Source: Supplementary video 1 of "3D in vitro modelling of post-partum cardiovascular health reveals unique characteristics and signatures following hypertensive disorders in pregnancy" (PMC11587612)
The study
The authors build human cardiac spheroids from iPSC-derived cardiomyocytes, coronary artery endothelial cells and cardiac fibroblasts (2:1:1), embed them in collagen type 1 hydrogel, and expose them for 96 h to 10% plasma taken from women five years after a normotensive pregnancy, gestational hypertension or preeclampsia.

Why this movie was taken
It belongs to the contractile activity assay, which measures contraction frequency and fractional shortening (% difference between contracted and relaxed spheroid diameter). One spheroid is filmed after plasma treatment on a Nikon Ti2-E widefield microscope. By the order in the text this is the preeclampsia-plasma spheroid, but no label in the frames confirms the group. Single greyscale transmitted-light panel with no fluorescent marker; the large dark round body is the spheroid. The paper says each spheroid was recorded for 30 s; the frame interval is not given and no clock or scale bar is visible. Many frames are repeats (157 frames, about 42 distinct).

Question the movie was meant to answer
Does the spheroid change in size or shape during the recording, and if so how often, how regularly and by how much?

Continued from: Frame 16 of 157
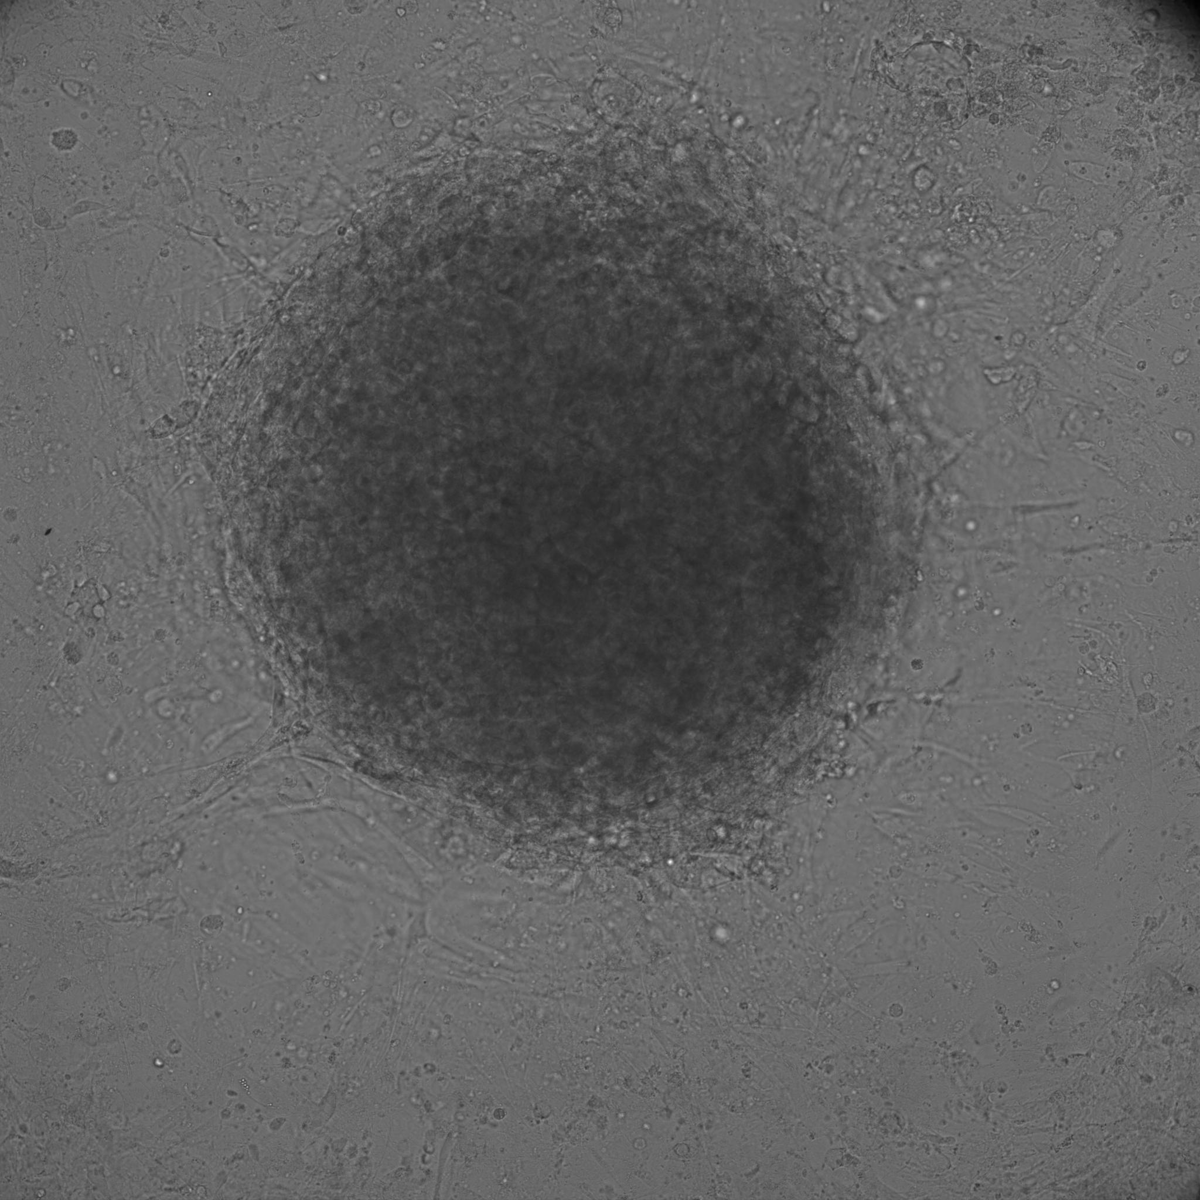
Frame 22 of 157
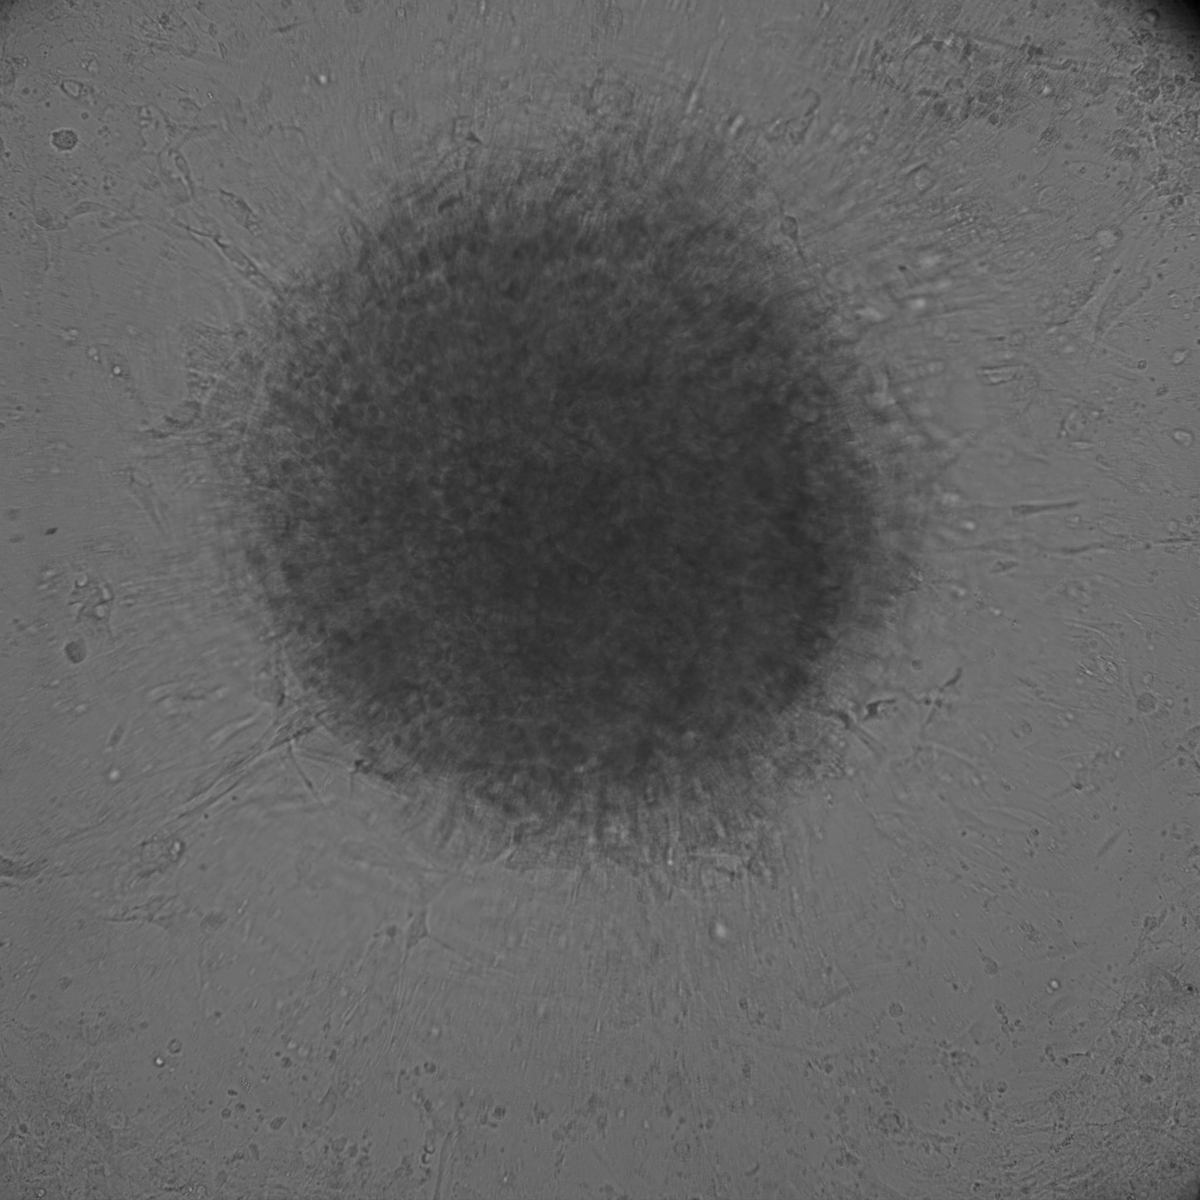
The cardiomyocytes stay relaxed through frame 21, then fire together again, starting a third contraction in frame 22. During the rest the rim creeps outward by only about a twentieth of the twitch's travel and slows steadily, as expected for elastic or viscous recoil in tissue and collagen. Frame 16 was therefore nearly, not fully, relaxed. No local twitch appears before the beat.

In frame 22 the rim smears radially on all sides and the dense body looks smaller, while texture near the centre stays recognisable. Small bodies outside the rim shift slightly inward, so this is shortening rather than re-expansion, with the collagen probably transmitting the pull.

Contractions have now begun at frames 5, 13 and 22. Frame 13 caught its contraction much earlier than frame 5 did, and frame 22 slightly later than 13, so the true intervals lie a little above eight and a little below nine frames. That fits a fairly steady pacemaker-like rhythm, probably set by slow depolarisation between beats. Two intervals cannot exclude irregularity, and the smeared edge prevents comparing this beat's strength with earlier ones.

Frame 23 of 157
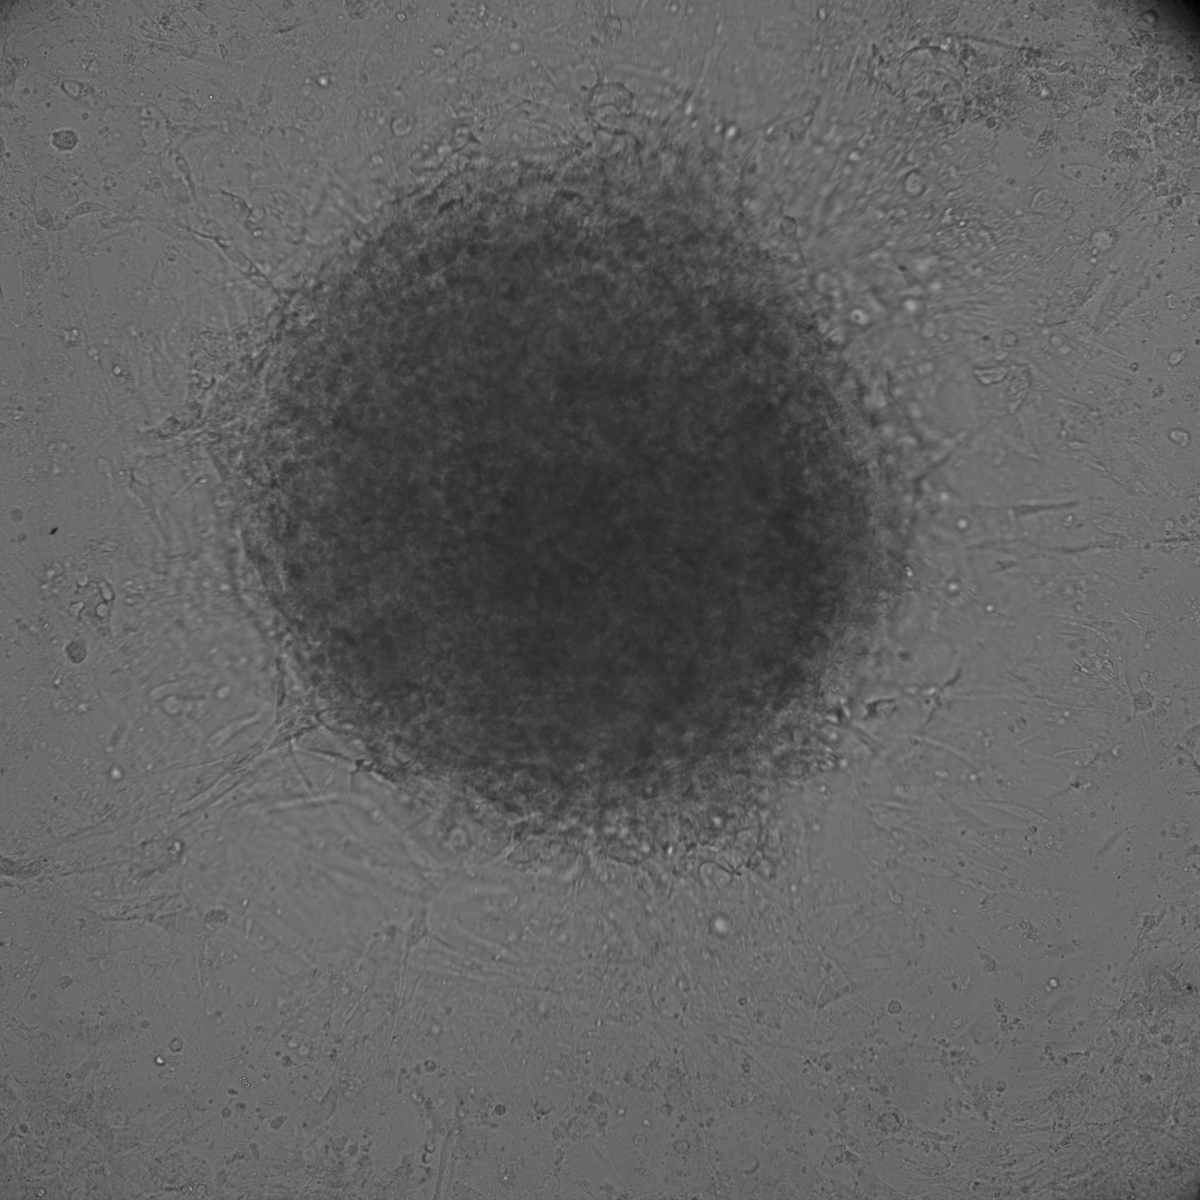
The cardiomyocytes have continued shortening and are now at or near peak contraction in the third beat. Rim cells that streaked in frame 22 are mostly sharp on all sides while the edge remains drawn in. Bodies around the spheroid have moved farther toward it, so sharpness here means a pause at the turning point, not a return to rest. Calcium-activated cross-bridge force is probably roughly balanced by the resistance of compressed tissue and stretched collagen.

Inward shifts also reach bodies many cell lengths beyond the rim, showing how far the matrix carries the pull. Nearly the whole edge stops together, with no obvious lagging patch, so coupling still looks good.

As in the second beat, a sharp contracted state follows one frame after the smear, which suggests similar timing, within the coarse sampling. Frame 23 gives a second usable contracted reference. Its inward travel is within about a tenth of that in frame 14, and the camera may have caught it slightly off its peak, so nothing points to a weaker beat.

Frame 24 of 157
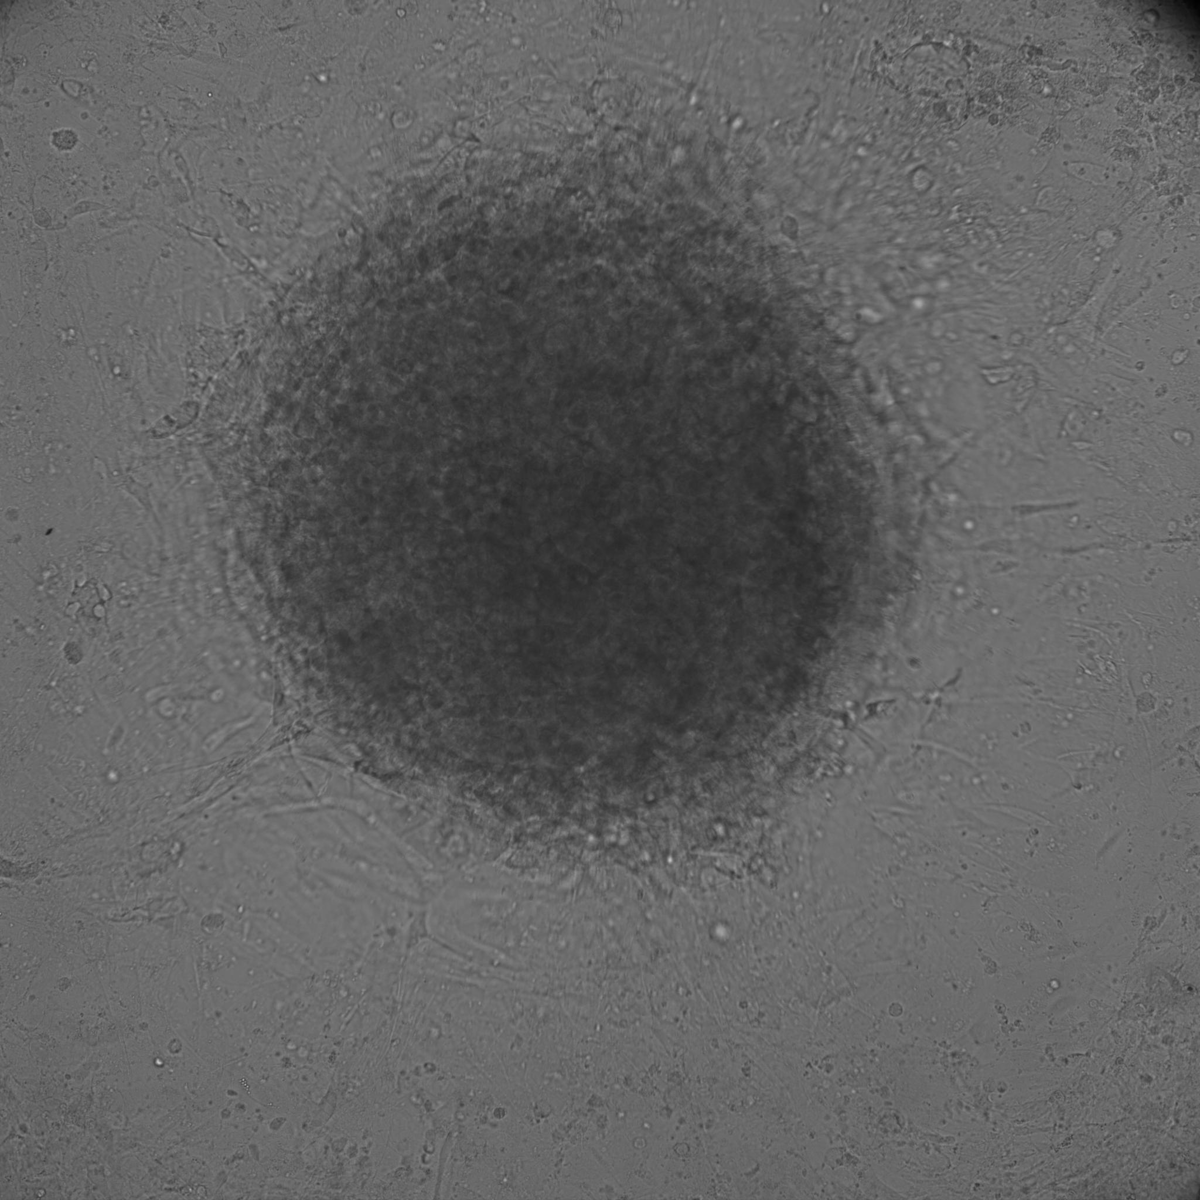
The cardiomyocytes are now relaxing from the third beat, and the spheroid is re-expanding. The rim has spread outward, and bodies on all sides have moved away from it together, the reverse of their inward shift during shortening. Radial streaks remain, most clearly along one side of the rim, while cells elsewhere are fairly sharp. Cells on that side travel farthest in each twitch, so they have more distance to recover and need not be relaxing late. About a fifth of the travel is still left, so relaxation is not complete.

Underneath, falling calcium is probably releasing cross-bridges while stretched collagen and compressed tissue recoil. The outward shift is largest beside the rim and fades with distance, as expected for an elastic matrix, and it is still detectable near the edge of the view.

As in the second beat, relaxation appears one frame after the near-peak state, suggesting a similar twitch course within the coarse sampling. This frame is not a safe relaxed reference for fractional shortening.

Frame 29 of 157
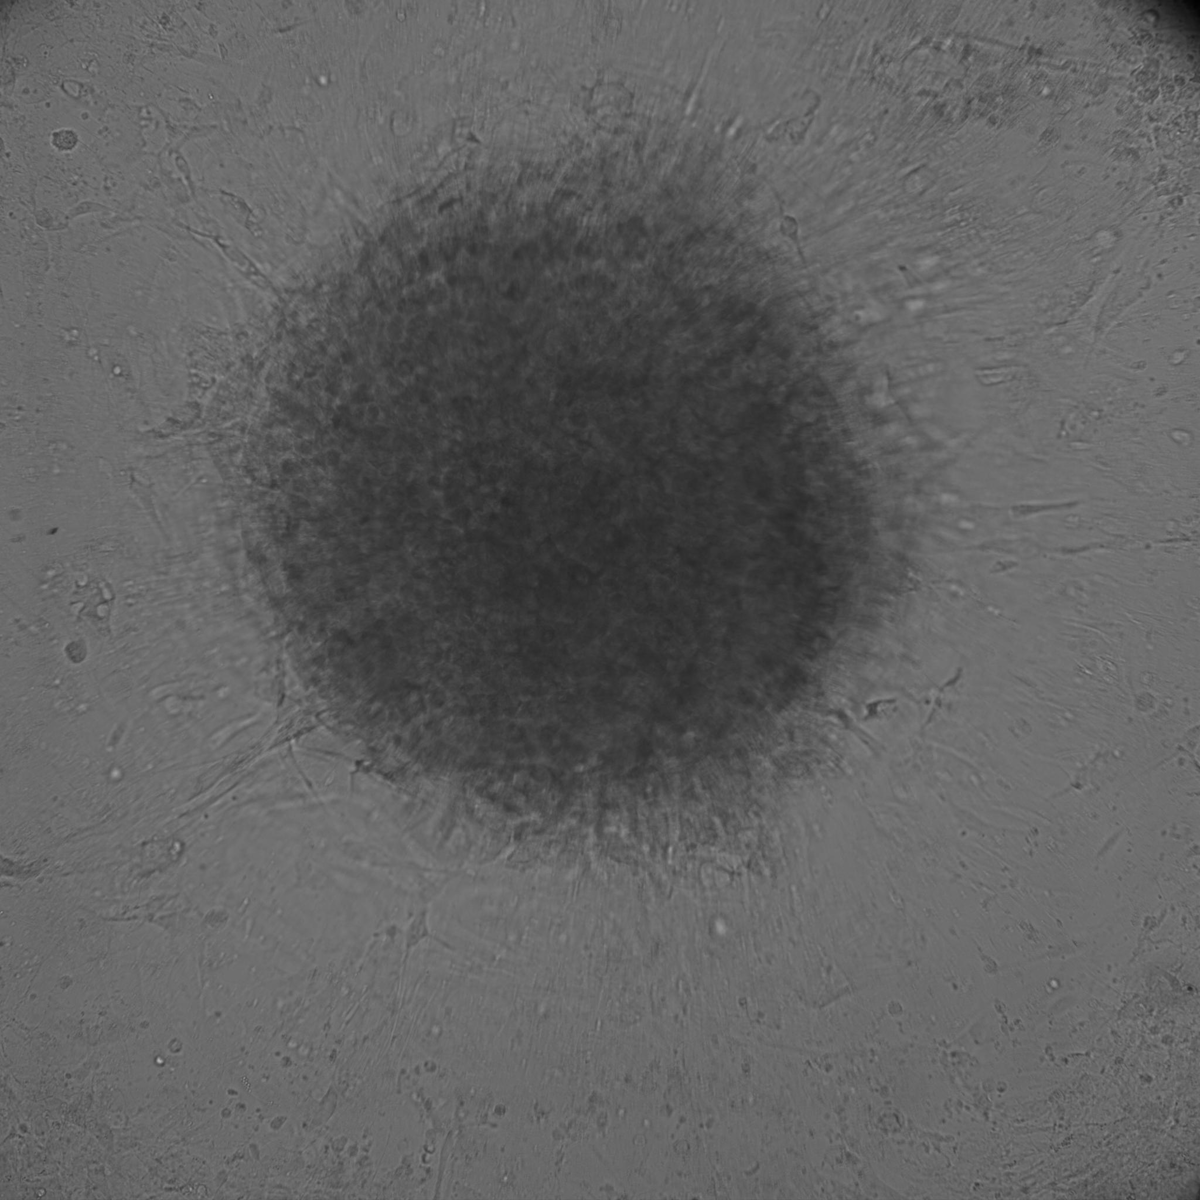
The cardiomyocytes finish relaxing, rest briefly, then fire together for a fourth contraction in frame 29. From frame 25 the rim cells are sharp, and only a slight, slowing outward recoil continues through frame 28, with no side lagging and no local twitching before the beat. In frame 29 rim cells streak radially on all sides and bodies in the surrounding matrix shift inward, so the tissue is shortening again and pulling on the collagen.

Contractions now begin at frames 5, 13, 22 and 29, spaced eight, nine and seven frames apart. Frame 29 also catches its contraction further along than frame 22 did, so this last interval is really a little under seven frames, about a fifth shorter than the one before. The beat is genuinely early, perhaps through faster diastolic depolarisation in the pacing cells, and the rest was cut short before recoil had fully levelled off. The rhythm is still roughly regular. If the 157 frames evenly span the reported 30 s, which is unconfirmed, this would be about 40 beats per minute. The smeared edge again hides this beat's strength.

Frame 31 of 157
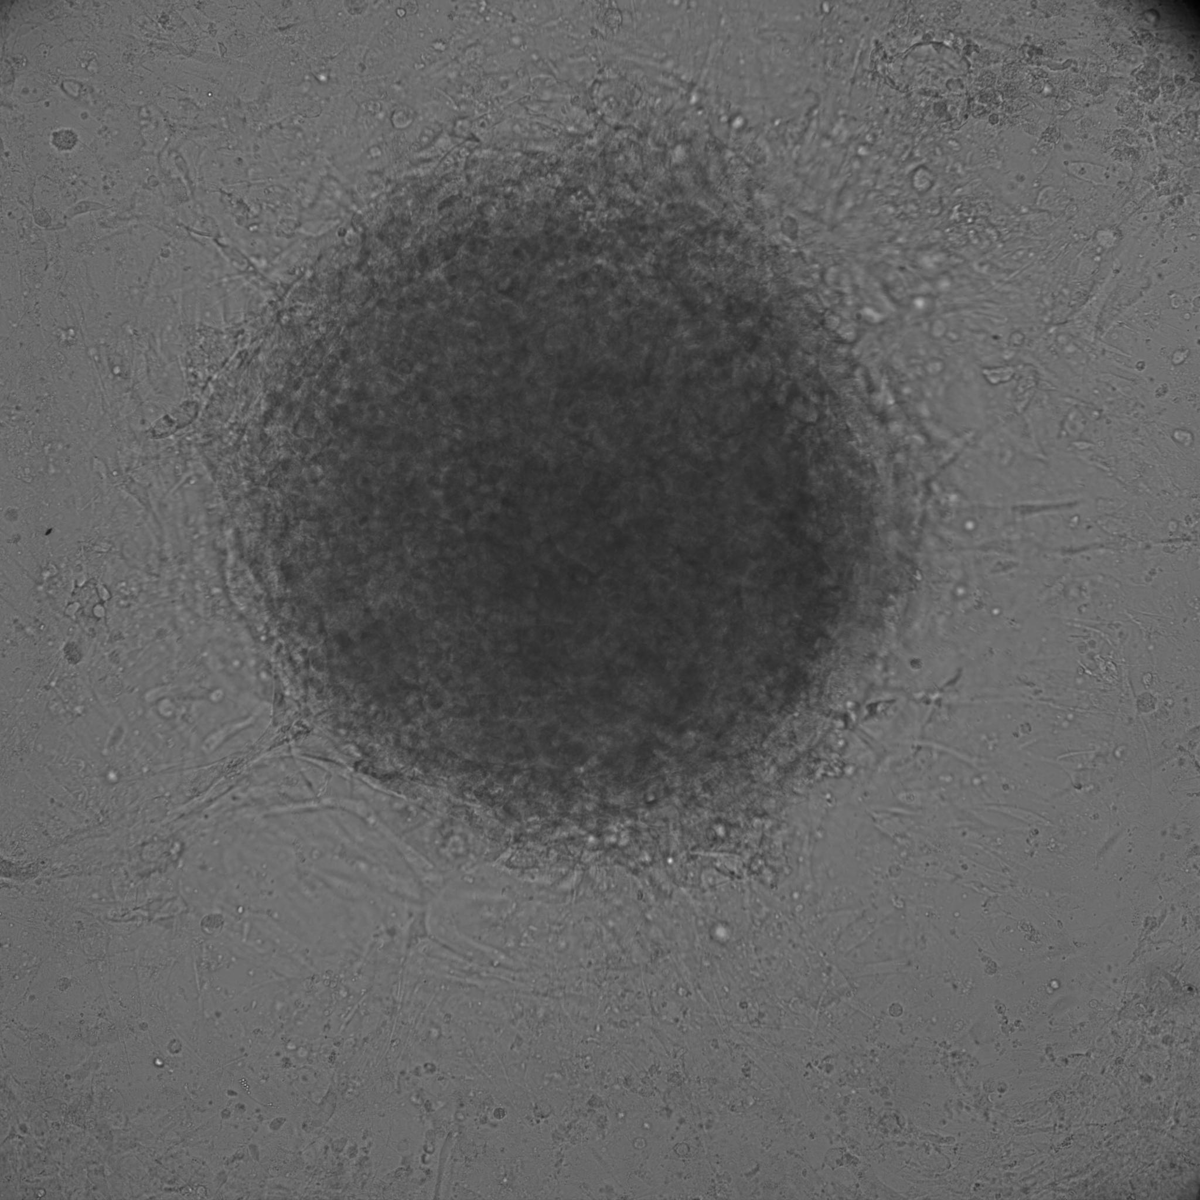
The cardiomyocytes relax from the fourth beat and the spheroid re-expands, nearly completing the twitch. In frame 30 the rim is still drawn in by about four fifths of the travel seen in frame 14, and the streaks are much shorter, so the tissue had just passed peak shortening. By frame 31 the rim has spread, its cells are mostly sharp, and nearby bodies have moved outward, consistent with falling calcium, cross-bridge release and elastic recoil. Slight blur remains around the rim and about a seventh of the travel is still to be recovered, so relaxation is not quite finished.

This twitch returns within two frames of the first smear, like the first beat, whereas the second took three. The camera caught the first and fourth twitches later in their course, so faster relaxation need not be invoked. That fits a fourth beat that began early relative to the previous two intervals, rather than one that merely looked early.

